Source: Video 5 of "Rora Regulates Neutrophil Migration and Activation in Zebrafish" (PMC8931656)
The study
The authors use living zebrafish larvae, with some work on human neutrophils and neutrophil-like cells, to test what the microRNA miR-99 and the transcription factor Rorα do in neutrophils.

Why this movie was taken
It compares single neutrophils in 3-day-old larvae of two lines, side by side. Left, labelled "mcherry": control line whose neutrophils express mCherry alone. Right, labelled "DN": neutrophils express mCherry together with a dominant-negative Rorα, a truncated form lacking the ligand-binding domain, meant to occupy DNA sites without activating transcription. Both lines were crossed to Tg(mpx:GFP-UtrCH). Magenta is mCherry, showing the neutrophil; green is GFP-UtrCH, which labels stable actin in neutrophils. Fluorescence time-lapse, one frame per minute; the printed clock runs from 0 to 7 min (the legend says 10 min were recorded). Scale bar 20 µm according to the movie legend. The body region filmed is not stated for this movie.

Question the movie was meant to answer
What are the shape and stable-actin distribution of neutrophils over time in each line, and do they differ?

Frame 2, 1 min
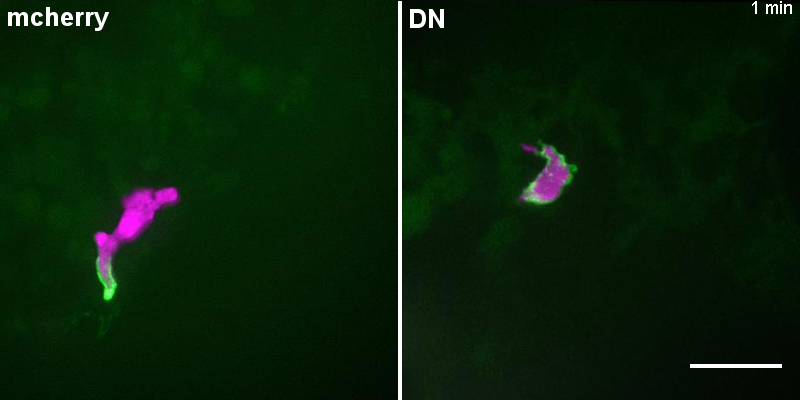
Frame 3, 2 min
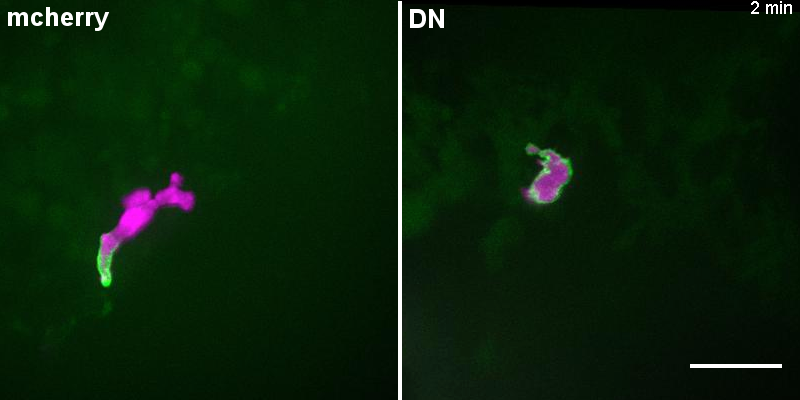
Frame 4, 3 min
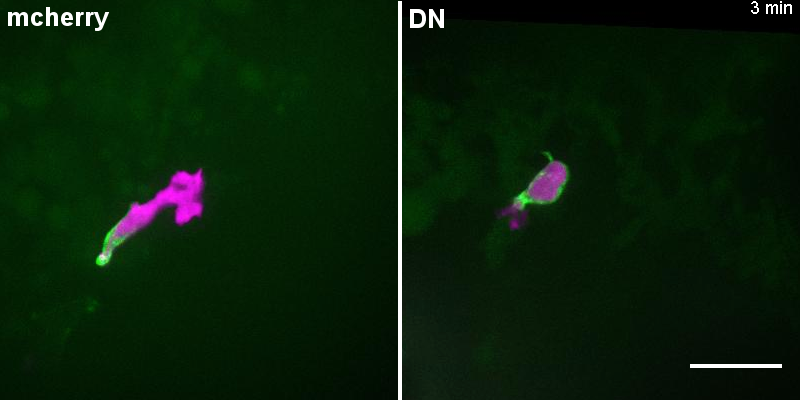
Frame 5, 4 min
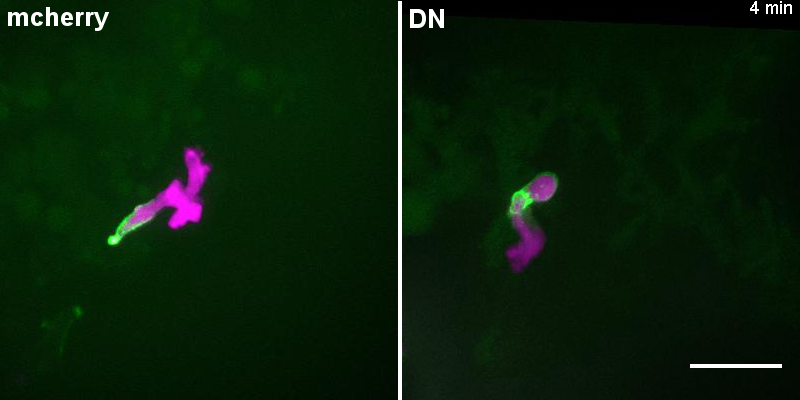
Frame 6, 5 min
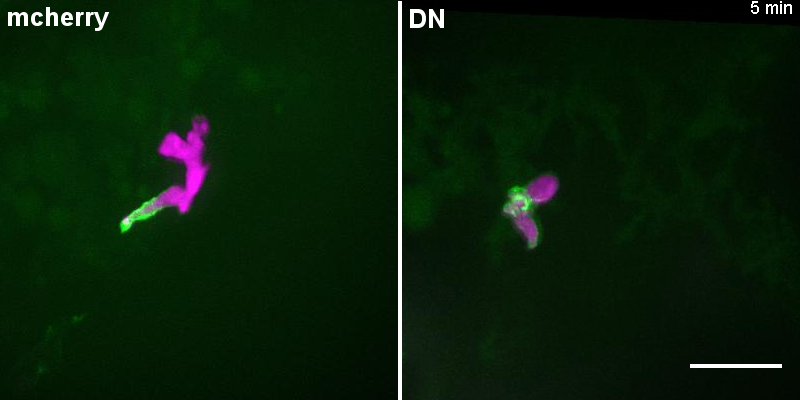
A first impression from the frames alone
DN protrusions gain stable actin as they are withdrawn, while control lobes are withdrawn with no visible stable actin. Seen: in the DN cell the upper protrusion is mostly bare at 1 min, outlined by UtrCH at 2 min and a thin UtrCH-positive thread at 3 min. The lower front is bare at 4 min, outlined and shortened at 5 min, and part of a UtrCH-rich mass at 6 min. In the control cell the losing lobes shrink at 2-3, 4-5 and 5-7 min without a visible UtrCH outline. Inference: there may be two ways to lose a protrusion. The control front may drain weak lobes into a winner while staying front-like, whereas the DN cell may convert a whole protrusion to rear-type cortex. A DN defect could then lie in keeping rear-type cortex out of the front, rather than in building fronts.

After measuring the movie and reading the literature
Stable actin lines two failing neutrophil protrusions
In one film of a single zebrafish neutrophil with a blocked Rorα protein, two bare protrusions became lined with stable actin around the time they were pulled in, and one control cell lost its front lobes without this lining but lined a side bump near its tail, so two separate ways of losing a protrusion are not shown.

What cannot be tested comes first: the film has one cell per line, one frame per minute, merged colours, no myosin marker and no stalled control. It cannot show why a protrusion is lost or whether Rorα matters.

A crawling neutrophil keeps stable actin, reported by UtrCH, at its tail and leaves its front bare. The lead says the dominant-negative (DN) cell lines protrusions with it as they are withdrawn, while control lobes are lost bare.

Seen: 2 of 2 followed DN protrusions go from bare to lined. In the upper tip the rim rises from 0 to +68 grey levels between 1 and 2 min at unchanged area (103, 115 px), in sharp frames, and the tip is then lost. Its shaft was lined from the start. In the lower front the rim rises from -1 to +65 as area falls by 56% in the same interval, so order is unknown. A third DN tip was already lined at 0 min. Control front lobes are bare in 7 of 7 lobe-frames, where a 40-level rim would be found.

One control event speaks against two separate modes: a side bump near the tail is bare at 0 min, starts to be outlined at 1 min and is lined at 2 min (+91, 100%), shrinking from 187 to 68 px. It may simply be tail advance, but it is a lined, lost lobe in a control.

Inference: lining may depend on closeness to the stable-actin domain. Bare DN protrusions lay 0-8 px from it, the control bump closed from 19 to 0 px, and bare control front lobes lay 15-84 px away. Two results weaken this. The distances overlap: a control lobe at 15 px was not lined. And at 5 min the DN lower front is brighter at its tip (+78) than midway (+27), so smooth spread from the neck is not seen. I put this reading at 0.5.

The authors already report stable actin mislocalized to the front or middle of DN cells, with disrupted polarity, using these same cells in Figure 5J. They do not describe timing. The supplement adds no data on it.

Nearest known: a RhoA activator enters retracting dendritic-cell protrusions (PMC7265309), and utrophin probes avoid growing HL-60 pseudopods (PMC5614560). The earlier zebrafish polarity paper could not be opened. What is left is small: in one protrusion of one DN cell, stable actin arrived before the protrusion was lost.

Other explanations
1. DN-specific conversion of whole protrusions to rear-type cortex (first reader). For: 2 of 2 DN protrusions lined over 91-100% of the edge, 7 of 7 control front lobe-frames bare; bright DN tip at 5 min. Against: 1 control bump also lined; genotype is confounded with behaviour, the control travelling persistently and the DN cell hardly moving. About 0.15.
2. Ordinary behaviour of any neutrophil that stalls or reverses: a failed front is re-covered by cortex. For: RhoA activator enters retracting dendritic-cell protrusions; utrophin is kept out of growing pseudopods. Against: nothing measured; no stalled control was filmed. About 0.25.
3. Compaction after retraction. For: lower-front lining and a 56% area loss fall in one interval. Against: the upper tip gains +68 at unchanged area; a zero rim cannot reach +65 by halving area. About 0.05 as the whole effect.
4. Focus or display artefact. For: the 4 min lower front is slightly soft and green is depressed under magenta. Against: upper tip sharp when bare and when lined; spike-in rims are recovered in the composite. About 0.05.

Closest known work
Nearest opened: PMC7265309: in dendritic cells the RhoA activator Lfc accumulates in retracting protrusions, its video title saying this precedes retraction, with myosin light chain rising alongside. Same: rear-type machinery in a losing protrusion. Differs: cell type, marker, no UtrCH.
PMC5614560 (opened): HL-60 cells; a utrophin probe labels cortex and is largely excluded from growing pseudopods; about 75% of pseudopods collapse into filopodia-like strands. Same: bare fronts. Differs: in vitro, no Rorα; passages read do not report utrophin entering a retracting pseudopod.
PMC8931656 (source, opened): same cells, mislocalization but no timing.
PMC7725310 (opened): actin/myosin cortex inhibits new pseudopods; no retraction timing in passages read.
PMC10724141 (abstract only): Rac during protrusion, Rho during retraction.
PMC7491649 and PMC5719257 (opened): word searches found no UtrCH data.
PMC2824622 (Yoo 2010) could not be opened, so an earlier zebrafish description cannot be excluded.
Left as new: in 1 DN protrusion of 1 cell, UtrCH lining appears before area loss.

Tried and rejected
Hidden control rims of DN size: not found; spike-in of 40 levels recovered, but not tested before compositing. Defocus of the upper DN tip: rejected. Threshold dependence: rejected. Drift, repeated frames: rejected. Compaction as full cause: rejected for the upper tip only.
A 7 min control ROI first read positive because it included tail; redrawn, the former lobe region at y 95-158 reads -1, 0% positive, and the flank nearer the tail (y 155-176) 67% positive. The left-bump ROIs were also redrawn.
Smooth neck-to-tip spread in the lower DN front: tested and not supported. Clean separation of lined and bare lobes by distance: not found.
Repetition elsewhere: no UtrCH.

